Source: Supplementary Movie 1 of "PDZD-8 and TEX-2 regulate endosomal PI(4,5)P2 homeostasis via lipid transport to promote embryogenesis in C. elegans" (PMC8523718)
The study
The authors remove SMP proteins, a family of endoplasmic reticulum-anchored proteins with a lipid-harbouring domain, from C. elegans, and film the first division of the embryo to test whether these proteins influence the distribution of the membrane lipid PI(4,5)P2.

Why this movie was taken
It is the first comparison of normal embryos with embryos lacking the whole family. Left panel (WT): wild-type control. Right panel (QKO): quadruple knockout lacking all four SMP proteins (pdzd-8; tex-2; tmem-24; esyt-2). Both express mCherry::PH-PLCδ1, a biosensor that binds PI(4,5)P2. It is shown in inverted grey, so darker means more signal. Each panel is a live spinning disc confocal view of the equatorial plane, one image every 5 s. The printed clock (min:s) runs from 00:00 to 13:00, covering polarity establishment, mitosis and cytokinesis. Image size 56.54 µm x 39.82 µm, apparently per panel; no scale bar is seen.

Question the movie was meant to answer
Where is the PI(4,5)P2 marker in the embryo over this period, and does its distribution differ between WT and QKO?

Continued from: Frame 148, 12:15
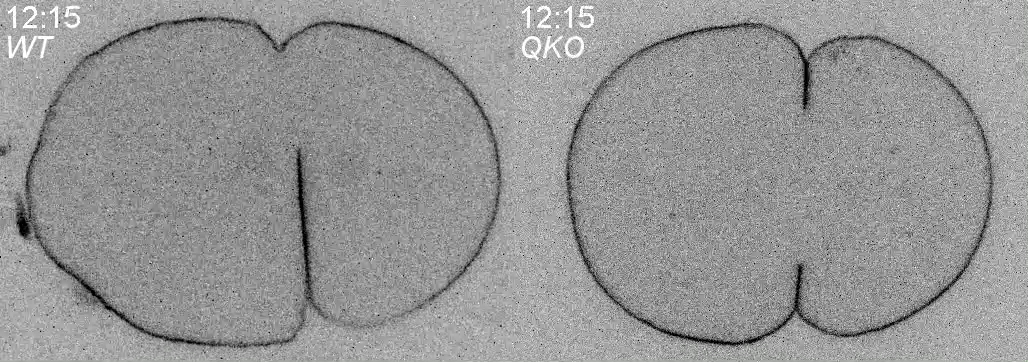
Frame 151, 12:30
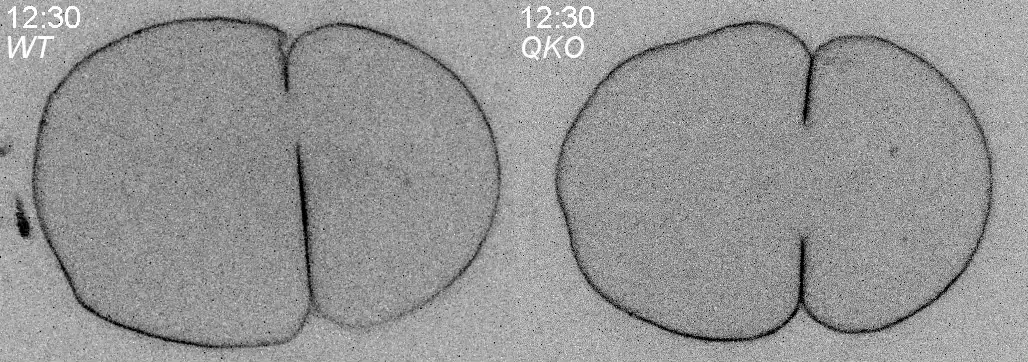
The WT contractile ring has switched sides: the slow flank now does nearly all the closing. Its notch sharpens and folds into a slit, advancing about 4.5 µm, while the long partition gains only about 0.5 µm, leaving a gap near 6 µm. The partition edge may be nearly immobile while the rest of the ring catches up. The new slit's signal strengthens as its walls meet, again fitting stacked membrane.

QKO closes from both sides, each slit gaining about 2–3 µm, still without distinct PI(4,5)P2 build-up at the tips. Its opening remains wider, near 12 µm, consistent with its later start.

Both anterior cells change shape as constriction continues. WT's anterior membrane pulls back from the stationary external body, then a corner bulges on the adjacent flank by 12:30; QKO's anterior pole bulges outward by about 1 µm, mostly by 12:25. Pressure against locally weaker cortex probably drives this with or without SMPs.

QKO has one small posterior punctum, clearer from 12:25; WT has an equally modest, fainter one.

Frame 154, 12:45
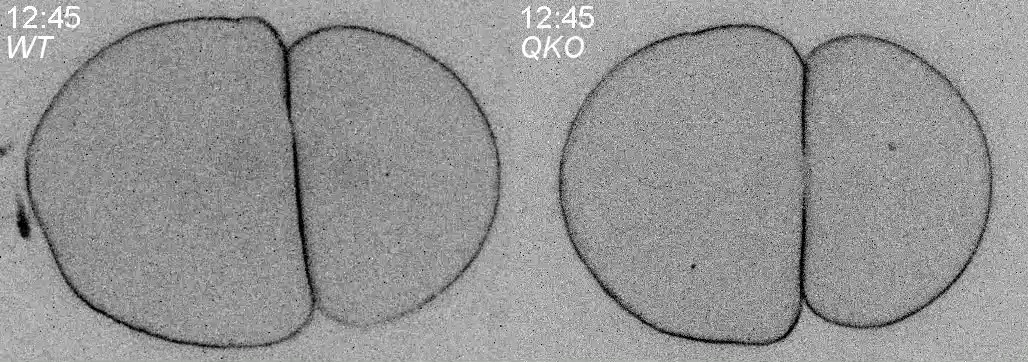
The WT embryo's closing membranes now meet across the focal plane, dividing it into a larger anterior AB and a smaller posterior P1. The gap narrows by 2–2.5 µm every 5 s, with the long partition advancing again, and by 12:45 the two partitions join slightly out of line. One plane cannot show whether the ring has fully closed or abscission has occurred.

QKO's ring first closes by nearly 2 µm per 5 s, close to WT's rate. Between 12:40 and 12:45 its gap of about 8.5 µm is abruptly reduced to 3–4 µm, bridged by faint PH signal. The ring's edge probably swept obliquely into the section, so this need not mean faster constriction. QKO nearly catches up, and neither meeting point shows PI(4,5)P2 build-up. Faint areas on both sides of its partition are probably reforming daughter nuclei, as in WT earlier.

Earlier anterior bulges relax by 12:35–12:40. By 12:45, AB instead bulges beside the furrow in both embryos, probably as pressure finds newly weaker cortex.

A small QKO AB punctum appears at 12:40 and sharpens, while its P1 punctum persists; WT's remain fainter or smaller.

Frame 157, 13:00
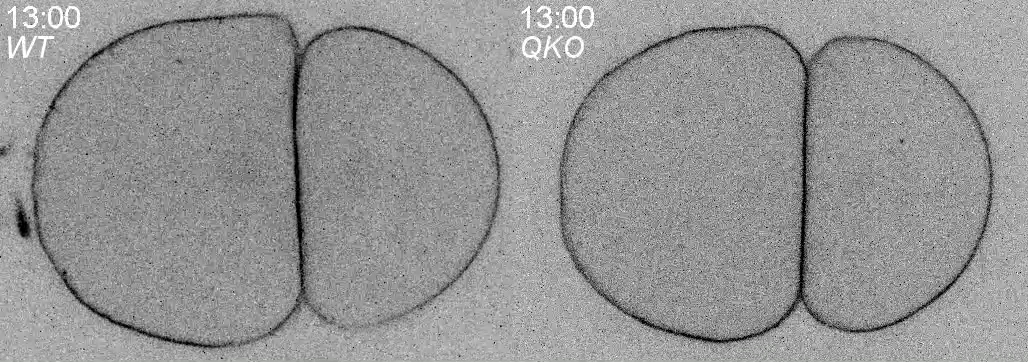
Both embryos now have a continuous membrane partition between AB and P1 in this plane. QKO's faint bridge fills in by 12:50, leaving a straight boundary, so SMP loss does not prevent ingression from spanning the cell; abscission remains unresolved. WT's offset join smooths out and its slanted partition turns more upright, its two ends shifting about 1 µm in opposite directions, probably as cortical tensions in AB and P1 rebalance. The even PH signal fits two apposed membranes without local PI(4,5)P2 build-up.

QKO's AB bulge rounds off by 12:50. WT's AB corner rounds, then pushes over P1 at 12:55 and partly recedes, while its anterior membrane retracts about 1 µm and slightly rebounds, fitting continued pressure against an uneven cortex.

QKO's AB punctum is gone by 12:50; its P1 punctum looks irregular, then small and compact by 13:00. Overall, PI(4,5)P2 stays mainly at the plasma membrane in both embryos, but QKO more often carries large, lasting internal PH-positive bodies. One embryo per genotype cannot establish how typical this is.

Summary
PI(4,5)P2 lies mainly in the plasma membrane that the actomyosin cortex pulls on, so its PH marker also traces the zygote's mechanics. At the start both cortices contract, forming pseudocleavage furrows that regress by about 03:10–03:50 in WT and 05:00 in QKO. The pronuclei meet, probably drawn together by dynein and microtubules, near 03:50 in WT and 05:25–05:35 in QKO, then centre. Nuclear areas start to fade at about 07:00 in WT and 08:10 in QKO, suggesting mitotic entry. A contractile ring, normally positioned by the anaphase spindle, begins furrowing at about 10:00 in WT and 10:45–11:00 in QKO. WT closes first from one flank, then from the other; QKO closes from both. Membrane partitions separate AB from P1 in this plane by 12:45 (WT) and 12:50 (QKO), so QKO's lag shrinks from over a minute and a half to a few seconds. QKO carries large PH-positive bodies about 1 µm across for much of the movie (clear around 01:10–04:15, 05:05–05:30 and 06:45–11:30). WT shows none at first, then one of 0.6–0.9 µm at 07:10–09:40 and smaller ones later.

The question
Partly answered. In both embryos the marker stays mainly at the plasma membrane. The finished partition carries about twice the signal of a single membrane (13:00), as expected from two apposed membranes, and no furrow tip stands out (11:40). The difference is internal: QKO has large, lasting PH-positive bodies from the first minutes (03:50, 08:35). These probably represent PI(4,5)P2 on internal membranes, but this movie has no organelle marker. In a separate QKO embryo (the paper's Supplementary Movie 2), about 40% of internal PH spots also carry myosin NMY-2, far above chance, so some may have taken cortex in with the membrane. The difference is one of degree: WT's body is as dark as QKO's at its best and nearly as large by 09:15, and at 13:00 neither embryo has a large one. WT membrane is fainter along one posterior flank throughout, perhaps from tilt or focus. One embryo per genotype and one plane cannot establish frequency, total amount or cause.

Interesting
First, QKO's large punctum swings sideways by 2–4 µm with a cycle near 20 s from about 09:40 to 11:05, and WT's swings by 3 µm at 09:20–09:40, before its furrow starts. Spindle poles rock transversely from about anaphase onset (PMC2924899), so these bodies may be tethered to asters or stirred by them. The motion is clear, the link likely. Co-imaging tubulin with RAB-5, RAB-7 or lysosomal markers, and suppressing rocking with gpr-1/2 RNAi, would test it.

Second, WT's one-sided partition nearly stalls at about 12:15–12:30 while the opposite flank takes over; QKO closes more evenly. This is probably normal variation rather than an SMP effect: one-sided furrowing is usual in this zygote (PMC12013513), and in the paper's Supplementary Movie 3 the pattern is reversed, with QKO closing mostly from one side and WT from both. End-on imaging of myosin or anillin in many embryos would settle it.

Third, AB bulges beside the furrow in both embryos at 12:45, suggesting cytoplasmic pressure against locally weak cortex. The shape change is clear, the cause moderately likely. Imaging cortical myosin and laser-cutting the cortex to compare tension would test it.

